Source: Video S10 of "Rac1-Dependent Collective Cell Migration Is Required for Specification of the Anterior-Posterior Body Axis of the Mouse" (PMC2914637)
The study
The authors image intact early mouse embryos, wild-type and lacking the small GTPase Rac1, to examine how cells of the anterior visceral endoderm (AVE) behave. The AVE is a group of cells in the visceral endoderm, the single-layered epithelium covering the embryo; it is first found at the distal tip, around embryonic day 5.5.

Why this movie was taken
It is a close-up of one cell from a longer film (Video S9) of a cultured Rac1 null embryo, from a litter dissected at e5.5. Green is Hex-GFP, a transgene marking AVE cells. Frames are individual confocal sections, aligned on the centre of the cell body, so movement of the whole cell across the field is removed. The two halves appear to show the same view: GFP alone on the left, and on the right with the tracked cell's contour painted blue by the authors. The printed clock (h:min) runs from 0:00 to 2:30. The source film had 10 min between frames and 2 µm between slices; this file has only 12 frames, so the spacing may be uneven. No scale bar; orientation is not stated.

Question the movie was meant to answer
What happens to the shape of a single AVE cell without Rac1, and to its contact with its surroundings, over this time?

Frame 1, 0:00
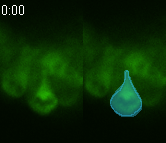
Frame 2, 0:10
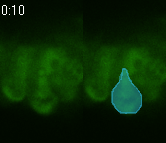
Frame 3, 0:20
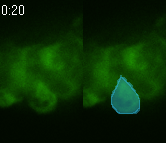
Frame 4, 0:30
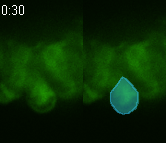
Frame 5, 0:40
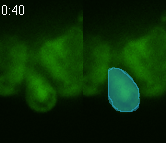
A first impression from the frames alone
A bulging cell comes to span nearly the whole Hex-GFP layer, without evident protrusions. Frames: at first the rounded body stands beyond the neighbours and the painted inner tip stops short of the inner margin of the Hex-GFP tissue. From 1:30 the pole is nearly level with the neighbours. By 2:10-2:30 the smooth tip reaches about the level of their inner ends. The margins of the layer move much less than the cell's two ends. Inference: the cell re-spans the epithelium, which is the reverse of extrusion. Possible drivers are lateral squeezing, pulling through an inner adhesion or actomyosin contraction. The cell's shape is therefore not static, even though the background study links Rac1 loss to missing protrusions. Changes of section could explain part of this.

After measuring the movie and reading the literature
One bulging mutant cell flattens and lengthens
In one cell of one mouse embryo lacking Rac1, an outward bulge grew and then sank back while the cell's painted outline became longer and thinner, but it is untested whether the cell had ever lost its inner attachment or ever regained it.

Needed tests that cannot be run here come first. Without the z-stacks, a basement-membrane label or a DNA label, neither detachment, reattachment nor division can be decided. This is also one cell in one embryo.

In the single sections the description fits. The tracked Rac1 null cell stands 9.5-16 pixels beyond the mean of its neighbours from 0:00 to 0:50 and 2.5-5.5 pixels from 1:30. Its painted length goes from a minimum of 36 to 62 pixels while its width falls from about 30 to 20-24. The inner edge of the green tissue above it moves little.

The change falls in a 40-minute gap, so I placed the cell in its parent film. Video S10 registers on S9 one frame later, at the same scale. S9 is extended focus and holds the missing times. There the bulge is 5-7 pixels at 0:00-0:20, 13-15 at 0:40-0:50, then 12, 10 and 7, and 2-4 by 2:20-2:30. The subsidence is therefore not only a change of plane. But the projection also weakens the first reader's story: the early bulge equals that at 1:30-2:10, so the net change is small, and a bulge is back at the site from 3:00. The tissue drifts inward as well.

Identity after the gap is likely but unproven. A dark hole with a bright cap links 1:10 and 1:30, yet the projected bump lies 11-15 pixels from the painted body. The inner tip is hand-painted, in poor contrast at the end, and a streak passes beyond it at 0:10. 'Re-spans the layer' is inference; so is every proposed force.

My choice is a transient bulge that subsides (about 0.45). Section and contour effects at the inner tip (0.2), mitotic rounding with re-insertion (0.2) and a painting switch (0.15) remain. The cell rounds, lacks a clear nucleus at 0:40 and is waisted and smaller at 0:50; rounding and re-insertion of this kind are known in intestinal organoids.

No independent repeat was found: of two S9 sites that bulged by 10 pixels, only this one fell to 4 or less. Wild-type and VE-deleted films were only viewed.

Figure S11 prints every frame. The passages read describe the teardrop and lost basal contact, not the later lengthening. What is left is a modest qualification, in one cell, of one-way detachment.

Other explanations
1. Section and contour effect for the INNER tip, about 0.2: one hand-chosen section per time; a thin neck may be out of plane or unpainted, as the 0:10 streak hints. It does not explain the S9 bulge curve.
2. Apical mitotic rounding with basal tether and re-insertion, about 0.2. For: shape factor 0.89 at 0:30, no clear single nucleus at 0:40, painted area 1154 to 821 px and a waisted outline with two dark holes at 0:50, then a narrower cell; phospho-histone H3-positive cells occur in mutant VE. Against: no DNA marker, no pair of daughters followed, noisy area, holes may be vacuoles.
3. Different cell painted after the 40 min gap, about 0.15: x offset of 11-15 px between projected bump and painted body.
4. Tissue drift or neighbours filling out: contributes (small net change), but does not alone give the 13-15 px peak.
Squeezing, adhesion and actomyosin: not testable here.

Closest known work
Nearest opened: PMC2914637, the same movie; it reports the teardrop phase and loss of basal contact. What is left as new: the later subsidence and lengthening of this 1 cell, printed but not commented on in passages read.
PMC12324399 (opened, passages): intestinal organoids; mitotic cells round apically, shrink basally, daughters re-insert. Same shape sequence; mitosis is not shown here.
PMC6553843 (opened, passages): VE divisions coordinated with AVE migration; no bulge-and-return in passages read.
PMC4216468 (opened, passages): review; says Rac1 mutants show little cell shape change.
PMC11511681 (opened, passages): basal projections of AVE cells; no such return in passages read.
PMC8854694 and PMC5931692 (abstract openings only): apical delamination of epiblast daughters without ASPP2; elastic basalward return of neural progenitor somata. Leads only.

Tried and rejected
Section change as the only cause of the bulge's fall: rejected, the fall is also in the extended-focus parent film across the missing times. Mismatch of the two halves: rejected, identical outside the paint. One-way re-entry from a maximal bulge at 0:00: rejected, the bulge first grew and later reappeared at the site. Repeat in a second S9 cell: not accepted; it looks columnar at S9 4:40-4:50, but its bulge is still 7-8 px. WT or VE-deleted absence: not claimed, no measurement made.

